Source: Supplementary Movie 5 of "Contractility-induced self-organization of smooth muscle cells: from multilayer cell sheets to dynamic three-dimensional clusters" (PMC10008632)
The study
The authors grow bovine aortic smooth muscle cells (passages 3-10) on flat surfaces, either fibronectin-coated glass or tissue-culture plastic, where the cells can form three-dimensional clusters. They film the cultures, measure the clusters and compare the measurements with physical models.

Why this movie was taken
It is one of a series covering different stages in the life of a cluster, and follows one cluster, with the surrounding cells, after it has formed. No drug treatment is mentioned; the surface and seeding density for this movie are not stated. Single panel, grayscale transmitted light (phase contrast in the figure legends, bright-field in the methods), 10X objective, with no fluorescent markers. The large dark body is the cluster. The printed clock runs from 00:00 to 23:30 h; with 142 frames this works out at about 10 min per frame, although the methods give 20 min for most recordings. Scale bar 100 µm.

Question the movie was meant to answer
Do the shape, projected size and position of a cluster change over about a day, and if so, how?

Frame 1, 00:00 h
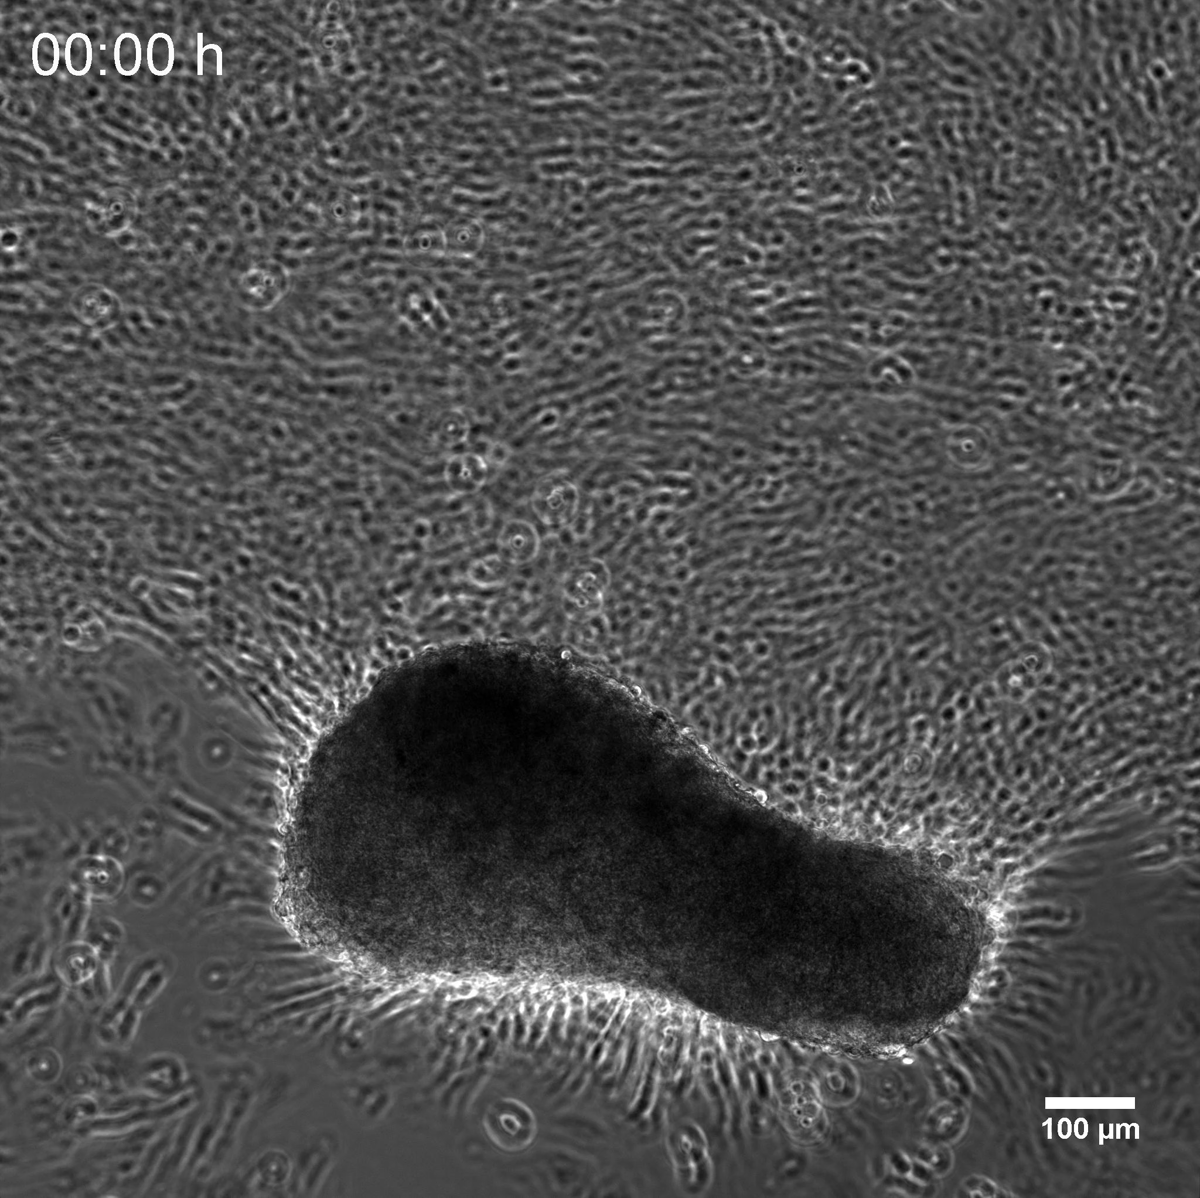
Bovine aortic smooth muscle cells are contractile, spindle-shaped cells. In other work they pull on the substrate through actomyosin linked to integrin adhesions, and on each other through cadherin junctions. When cell-cell pulling outweighs adhesion to the surface, a sheet can tear, retract and heap into a three-dimensional cluster, which then tends to round up as if it had surface tension. The movie asks whether a formed cluster keeps changing shape, projected size and position over a day.

Here the cluster is already compact but not relaxed: it is an elongated, pear-like body about 800 µm long, with one lobe wider than the other and a shallow waist between them. It is many cells thick, since it blocks most of the transmitted light, and its smooth border suggests cohesive surface cells. It sits at the margin of a confluent sheet of aligned cells. Sheet cells converge on its two ends, where the sheet's free edges meet it, which suggests, without proving, that they carry tension. On the opposite flank, elongated cells radiate onto sparsely populated surface, either as anchors or as cells migrating out. The sheet on one side and few cells on the other give it unequal attachments, so any net pull would probably draw it toward the sheet.

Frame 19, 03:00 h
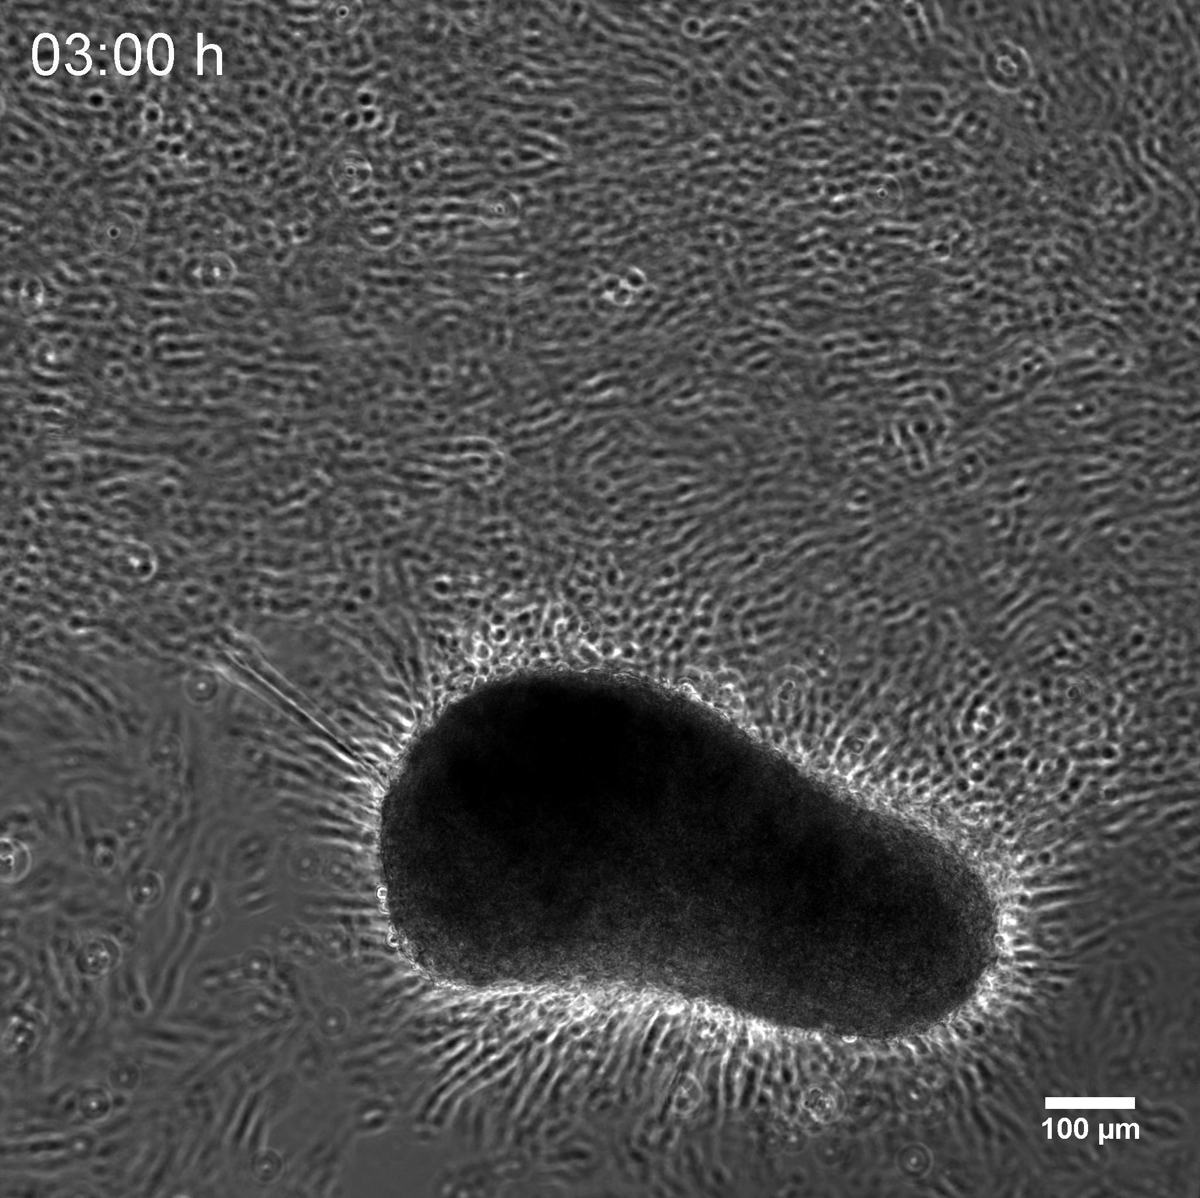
The cluster is rounding up by shortening along its long axis, from about 790 to 685 µm, while staying in one piece. Nearly all of this comes from the wide lobe, which retracts about 110 µm fairly steadily; the narrow end barely moves, perhaps because it is better anchored. The waist on the sheet side has almost straightened and projected area has fallen by roughly a tenth. The body transmits less light, so cells are probably moving into a taller or denser mass, driven by actomyosin tension and cohesion. Some cell loss cannot be excluded.

As the wide lobe withdraws, a straight strand now links it to the sheet's corner, probably cells stretched under tension, and neighbouring cells fan out radially around the lobe. Slow, one-ended shortening fits contraction against adhesive drag.

My expectation of a pull toward the sheet is not supported: the lobe's sheet-facing border moved away from it, and the cluster's centre shifted toward the narrow end.

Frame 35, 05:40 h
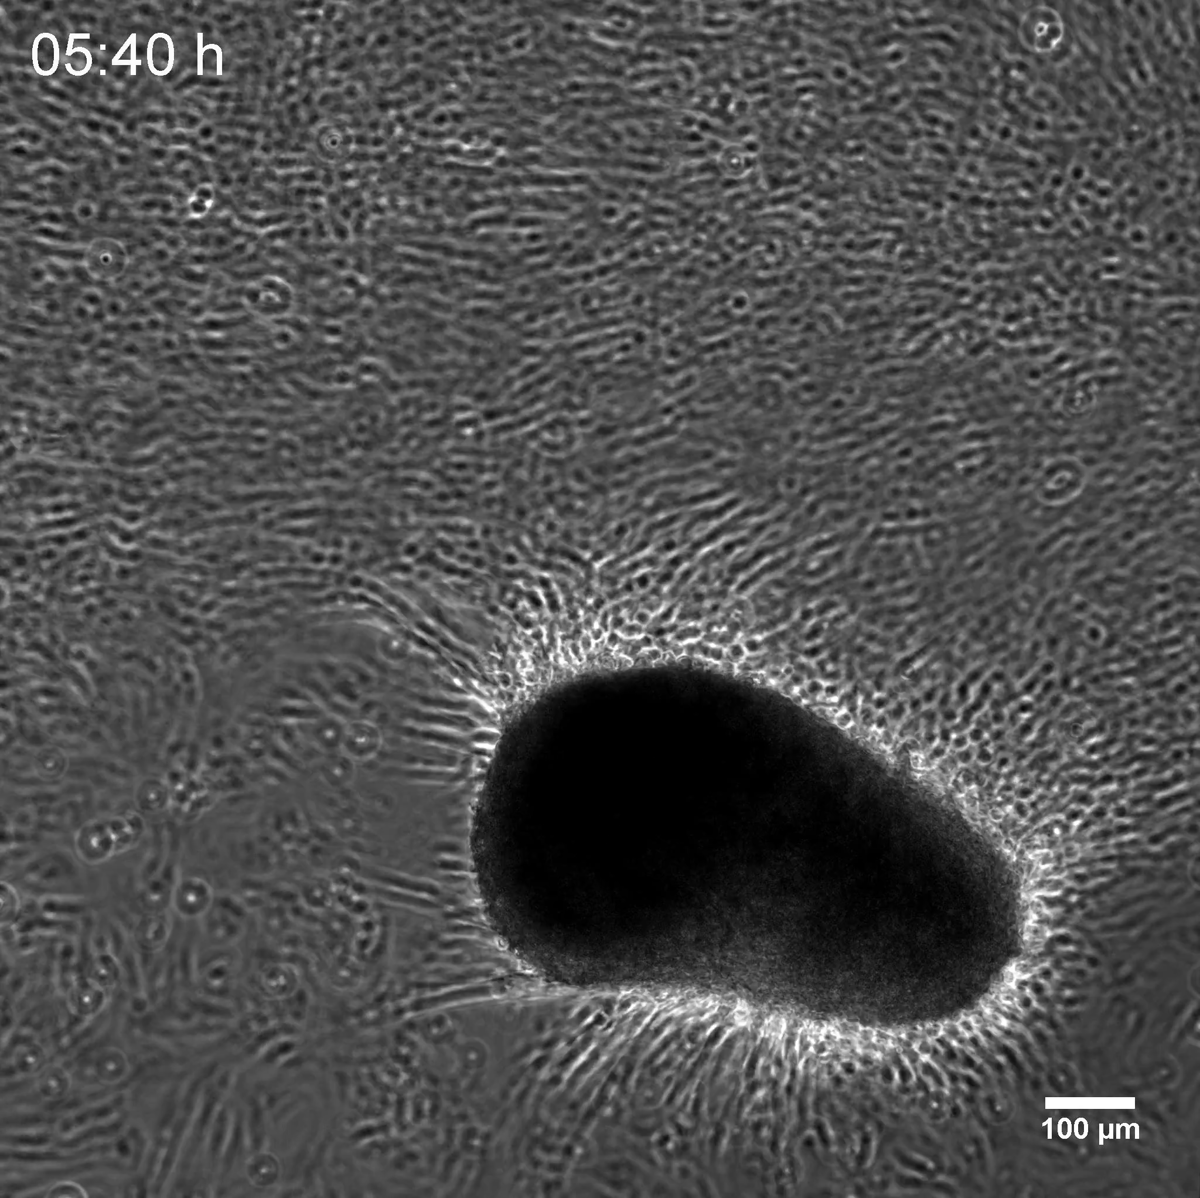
The cluster keeps rounding by pulling in its wide lobe, but it has now begun to shift as a whole. The lobe retreats about 100 µm, at roughly 30 µm/h until 05:10 and nearly twice that in the last half hour. The narrow end advances about 27 µm, half of it in that same half hour, which weakens my earlier idea that it is firmly anchored. Overall length falls to about 630 µm and projected area by another 6–7%, while the lobe becomes more opaque, as expected if cells are piling up in height.

The faster phase coincides with attachments thinning behind the lobe: a nearly bare gap opens there, crossed by a few straight strands, and curved free edges form at both of its corners. These suggest tissue under tension between remaining adhesions. Probably, losing rear anchors leaves pull toward the narrow end unbalanced. The earlier strand vanished within ten minutes of 03:00, by release or retraction. Sheet cells beside the lobe now align toward it over a wider zone, suggesting the sheet is being strained.

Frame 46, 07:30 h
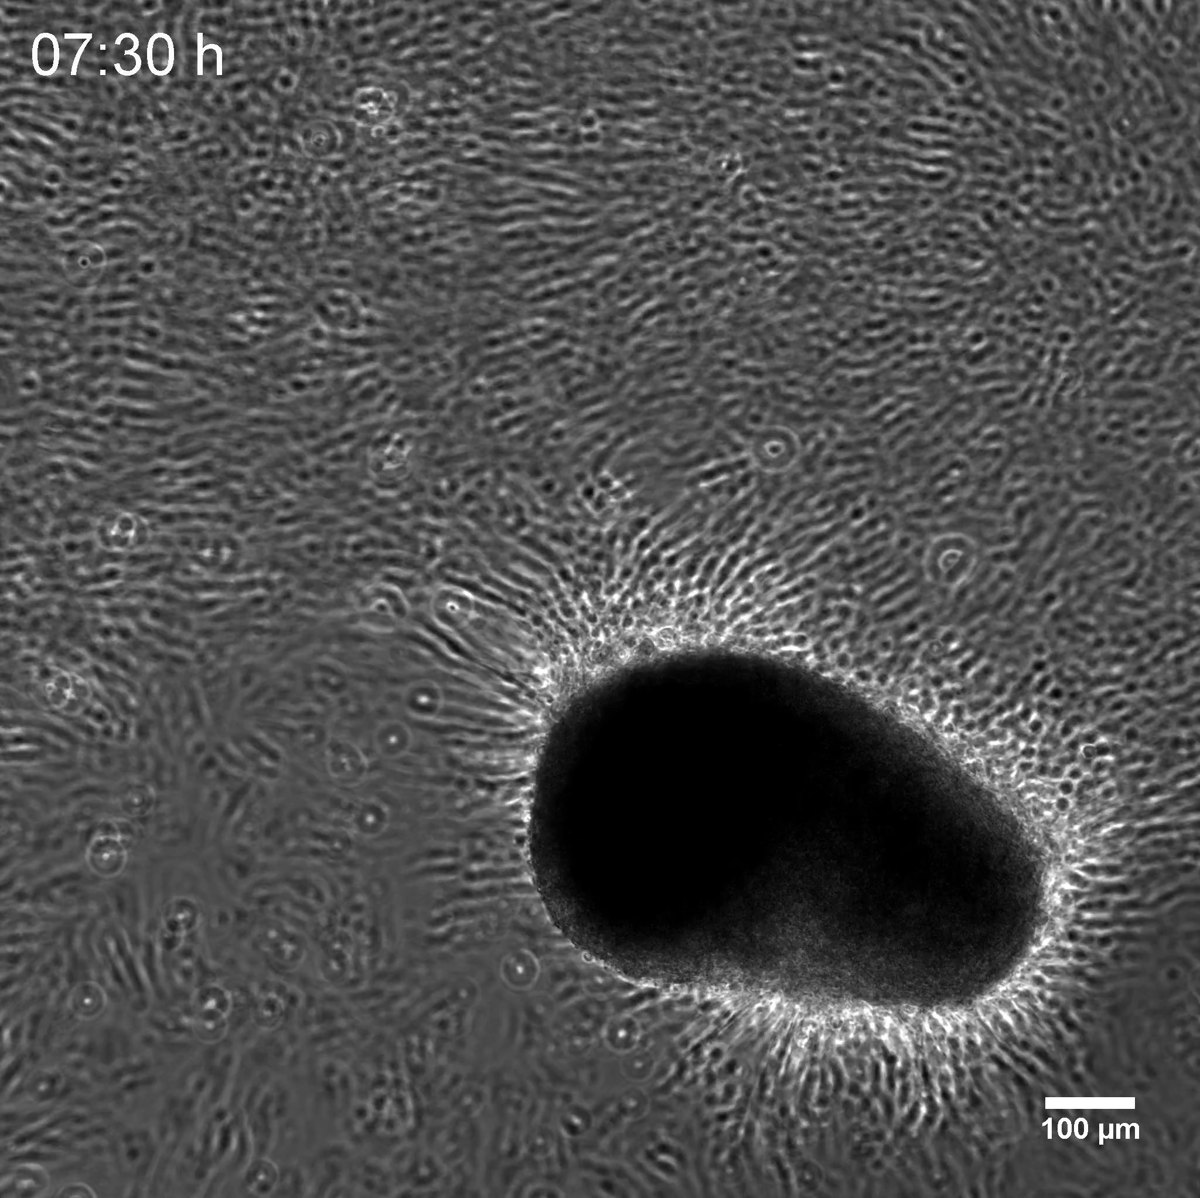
The cluster keeps compacting and travelling narrow end first, but both processes slow down. The wide lobe retracts about 65 µm, at roughly 50 µm/h for the first 20 minutes and then about 30 µm/h. The narrow end advances about 25 µm, mostly before 06:40, so length falls to about 590 µm and projected area by about 4%.

The last thick strand at the lobe's trailing corner thins and is gone by 07:10, leaving that corner smoothly rounded. The lobe does not speed up as it goes, so my earlier link between lost rear anchors and faster movement looks too simple; resistance from the crowded mass may now limit the rate.

The lobe's core is nearly opaque, while the flank away from the sheet still passes light, so thickness probably remains uneven. That flank withdraws and the opposite border advances, each by 15–20 µm. The surrounding cells show no matching common shift, so this is a real small step toward the sheet and revives my original expectation. Sheet cells fan farther out around the lobe, consistent with continued pulling.

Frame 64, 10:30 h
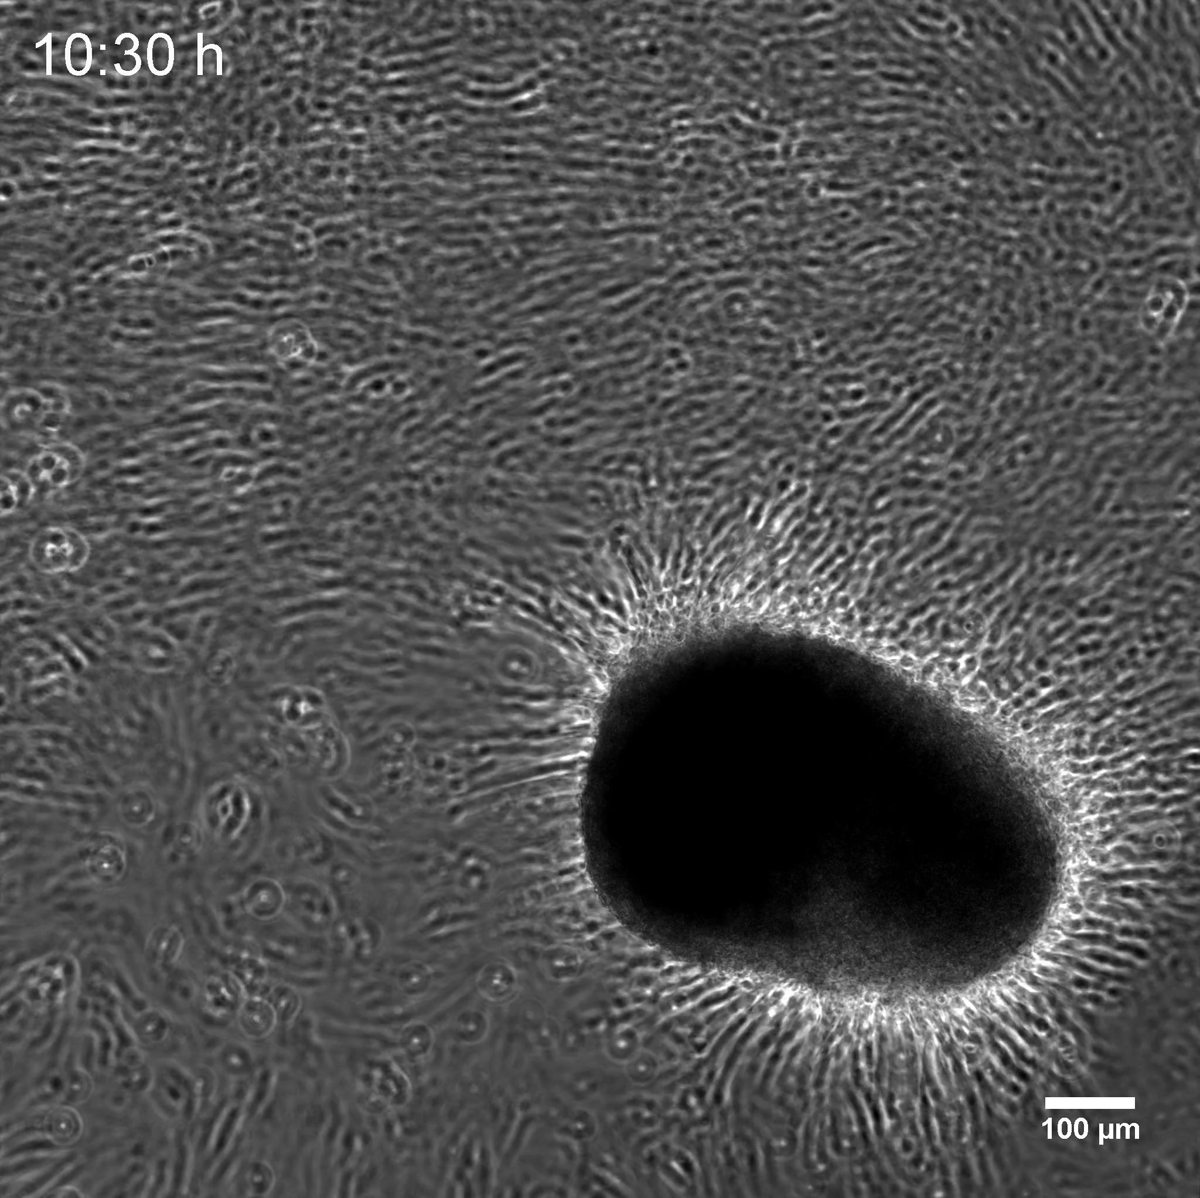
The cluster is still rounding and creeping narrow end first, now more slowly and evenly. The wide lobe retracts about 60 µm at a near-steady 20 µm/h, with no bursts, and the narrow end advances about 15 µm, so length falls to about 540 µm. The lobe's sheet-facing border advances about 25 µm while the opposite flank withdraws only about 10 µm, so the body broadens slightly and area probably drops by only a few percent. Shortening with broadening fits shape relaxation driven by cohesion and cortical tension; the slowing probably reflects a weaker drive as curvature evens out, or resistance from the packed interior.

The opaque core spreads toward the narrow end, leaving a smaller translucent wedge on the far flank, so thickness is probably evening out too.

Elongated cells now radiate from the lobe's far trailing corner, previously almost bare, and are more regularly radial around the narrow end. They could be migrating out, left behind, or reoriented by pulling.

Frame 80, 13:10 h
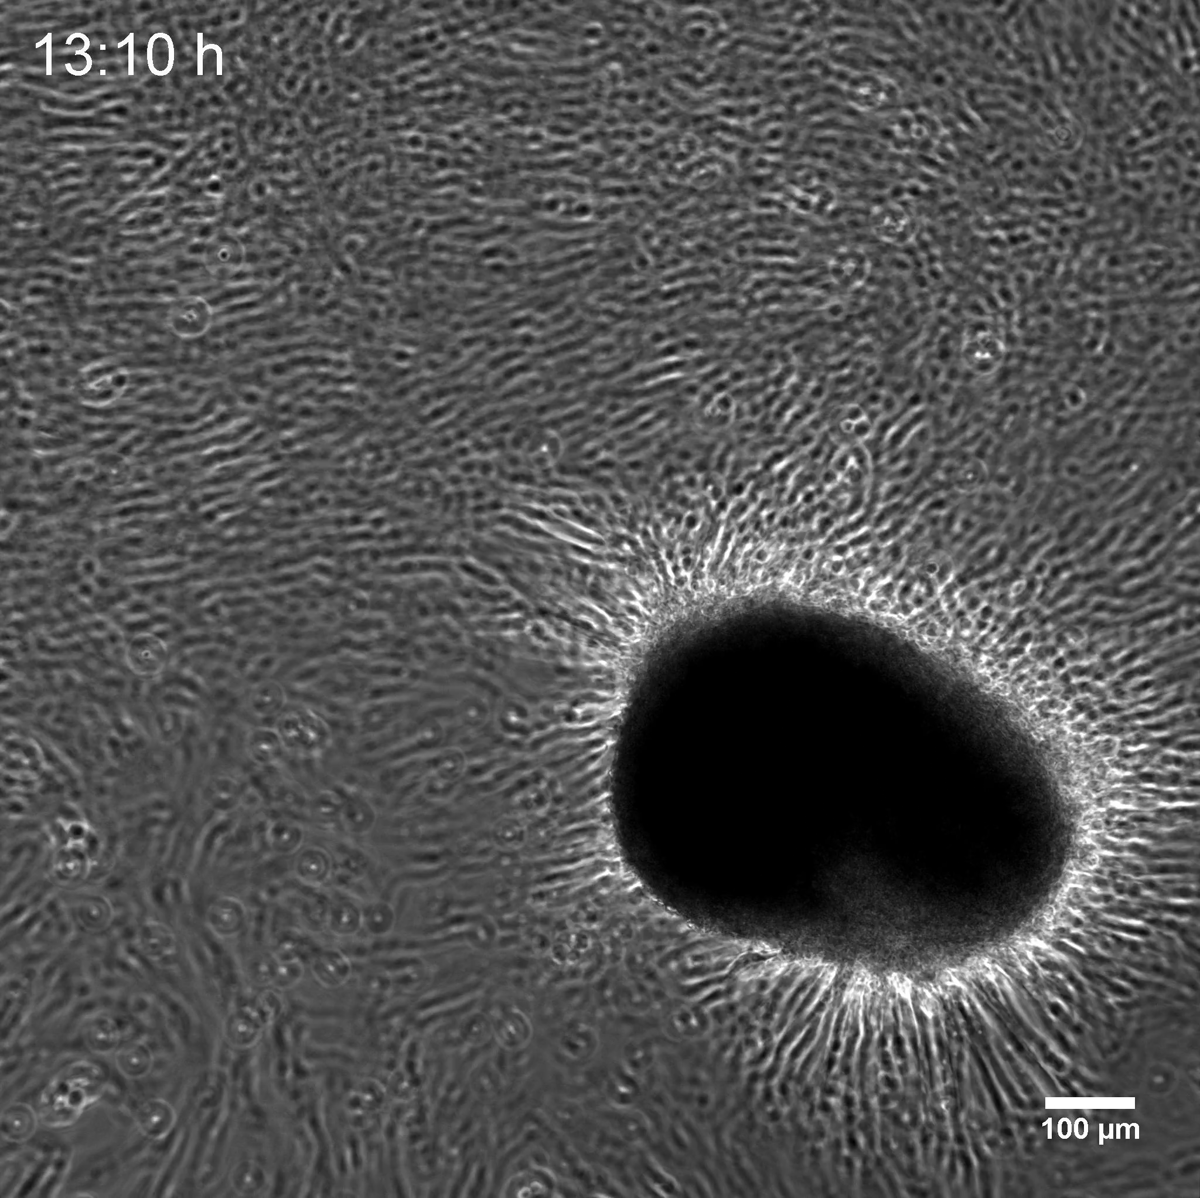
The cluster now moves more than it rounds. Its wide lobe retracts only about 35 µm, roughly 13 µm/h, while the narrow end advances about 15 µm, so shortening is slight and projected area falls by about 4%. Meanwhile both long flanks shift about 30 µm toward the sheet, more than half of it after 11:50, leaving width almost unchanged.

This is closer to translation than shape relaxation. The surrounding cells do not shift with it, so it supports my original expectation of a net pull toward the sheet. Sheet cells remain radially aligned and extend that pattern outward, with a prominent aligned bundle appearing at the lobe's sheet-side corner by about 12:40, perhaps under tension. On the opposite flank, long straight cells still span the margin and probably stretch or resist as the body withdraws.

A translucent wedge persists on that flank, so internal thickness is not yet even. The remaining egg shape suggests that cohesion is now nearly balanced by attachments or slow internal rearrangement.

